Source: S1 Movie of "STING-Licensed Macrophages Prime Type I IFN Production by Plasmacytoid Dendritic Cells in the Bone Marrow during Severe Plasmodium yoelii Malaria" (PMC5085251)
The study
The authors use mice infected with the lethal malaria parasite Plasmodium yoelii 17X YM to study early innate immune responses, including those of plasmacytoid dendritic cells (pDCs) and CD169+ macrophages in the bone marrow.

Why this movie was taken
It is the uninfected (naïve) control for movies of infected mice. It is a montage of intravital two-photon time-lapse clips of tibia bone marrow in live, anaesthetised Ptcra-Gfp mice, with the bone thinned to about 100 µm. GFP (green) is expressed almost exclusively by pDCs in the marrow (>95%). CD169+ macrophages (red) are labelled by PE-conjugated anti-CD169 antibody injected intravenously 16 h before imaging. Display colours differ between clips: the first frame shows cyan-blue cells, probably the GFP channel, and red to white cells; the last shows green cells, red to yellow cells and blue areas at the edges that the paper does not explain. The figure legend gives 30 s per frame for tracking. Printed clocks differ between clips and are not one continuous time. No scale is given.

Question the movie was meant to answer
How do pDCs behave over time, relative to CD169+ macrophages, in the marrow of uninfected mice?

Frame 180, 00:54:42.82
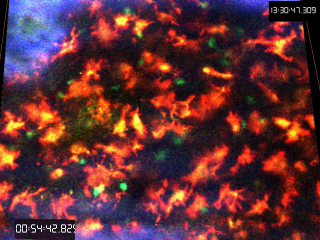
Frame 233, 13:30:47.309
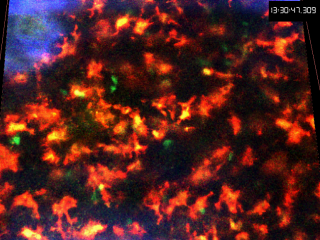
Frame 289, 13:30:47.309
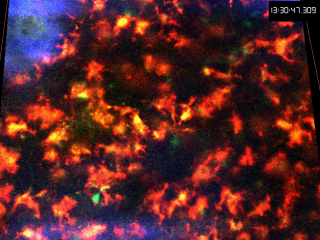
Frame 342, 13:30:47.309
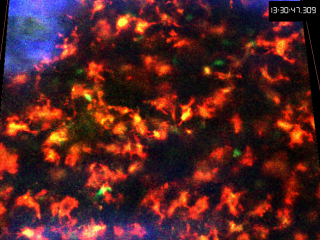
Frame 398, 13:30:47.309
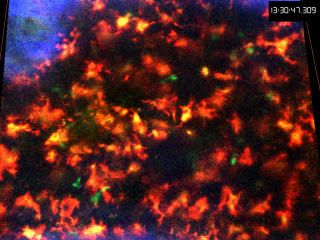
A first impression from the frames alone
A pDC apparently stays tethered to one macrophage while its body moves in and out, ending on a thin GFP+ stalk. Seen: the pDC is teardrop-shaped (frames 246-294), forms a hook over the macrophage (318-342), becomes rod-like (354, 390), rounds up (366, 426) and ends as a compact body on a straight thin stalk (438-450). Its inner tip overlaps anti-CD169 for most of this. Inference: a stable adhesion with repeated protrusion and contraction, possibly synapse-like, occurs without infection. Identity through the dim frames is assumed, and signalling is not shown.

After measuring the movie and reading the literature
One immune cell lingers on a macrophage, uninfected
In the marrow of an uninfected mouse, one plasmacytoid dendritic cell kept an arm lying over the same macrophage in all 72 images of a clip (roughly 36-50 minutes) while its body moved in and out, although the arm slid rather than staying pinned, and true contact in depth could not be tested.

The test the claim most needs, contact in depth, cannot be run: the movie gives a flat view of what looks like a rendered volume. Adhesion and signalling are also untested. What follows concerns one cell in one clip.

The observation itself is real. After the splice the second naive clip holds 72 distinct images. In all 72 a bright GFP+ cell sits beside one CD169+ macrophage near bone. It is the only pDC tracked throughout; the next longest track has 17 points. It passes from teardrop to hook, rod, round body, rod and finally a compact body on a thin stalk. The tip lies over red in 72 of 72 images, the body peak in only 18; the stalk exceeds random paths in all 66 images where the test is informative. The body makes two inward excursions. Dim images show no swap.

Several measurements restrain the word 'tethered'. The tip slides four pixels or more. Green at its first anchor falls to macrophage background by about frame 372, while it rises at the hook. Whether the tip is steadier than the body depends on how the body is located: similar scatter in one method, about half in the other. Moving the whole tip track to other places gives equal overlap in 4.4% of 916 shifts, and the cell was chosen after viewing, so overlap alone is weak evidence.

The simplest reading is a locally confined pDC probing one macrophage with a mobile process, for about 36 min at 30 s per image or about 50 min at 42 s; the clip's clock is frozen. Residence is not unique in naive marrow: 2 of 2 sites inspected in clip 1 hold pDCs for much of the clip, without this shape sequence. Infected movies show long contacts and elongated pDCs, but I did not find this sequence in either.

The source prose stresses hopping and transient naive contact, yet Fig 7A plots long naive arrests, one near 54 min. Mean naive contact was about 11 min, so this cell is an outlier of a plotted kind. One 50-min bar could even be it; unproved. The nearest paper, the group's 2022 follow-up, scores naive contact as short using a 5 um distance and would not separate tip from body.

What remains new is a description of one sliding process in one uninfected animal. Tracking tip and body in the original stacks would settle contact.

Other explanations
1. Overlap in projection, with the pDC held by something unlabelled (stroma, vessel, bone surface): not excluded; 4.4% of shifted tracks match the overlap and no depth data exist; against it, the hook follows the red outline. 0.25.
2. Replacement by another pDC in dim images: 0 gaps in 72, tip bright when body dims. 0.03.
3. GFP+ cell being engulfed or dying: no fragmentation, repeated shape change, brightness persists. 0.05.
4. Yellow tip is a macrophage process with bleed-through: tip green varies 65-223 at near-constant red, and green appears at the hook (39 to 200); but anchor pixels in about 360-372 are at macrophage background. 0.05 for the whole clip.
5. Drift or focus: xy drift is at most about 1.5 px, too small; depth shifts may explain dimming.

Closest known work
Nearest: PMC9648966 (eLife 2022, same group, passages opened): naive marrow pDCs move at 7.1 um/min; contact with CD169+ macrophages rises from about 2 to 16 min on infection; arrested infected pDCs are elongated. Contact is spot-to-surface within 5 um, so a tip held while the body moves is not separated. LFA-1/VLA-4 blockade did not lower pDC interferon. Left as new: only the description of a sliding process in one naive cell.
PMC5085251 (source, opened): same cells and condition; long naive arrests plotted, process dynamics not described.
PMC11254756 (Nature 2024, passages opened): steady-state pDC-megakaryocyte contacts; different partner.
PMC11852802 (not opened, abstract only): pDC conjugates with infected cells via CD54/CD11a.

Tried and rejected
Fixed anchor: rejected, the tip slides and green leaves the first site. Cell replacement: no gap in 72 images. Tip carrying its own red label: not supported. Regular oscillation: only two excursions. Tip-on-red as proof of contact: weakened by the shift test, 4.4% of shifts match. My earlier stalk test misplaced seeds in some images (233, 368) and was rerun. First clip 1 residence test excluded cyan cells and found nothing; redone and checked by eye. Seven literature searches gave no direct match.

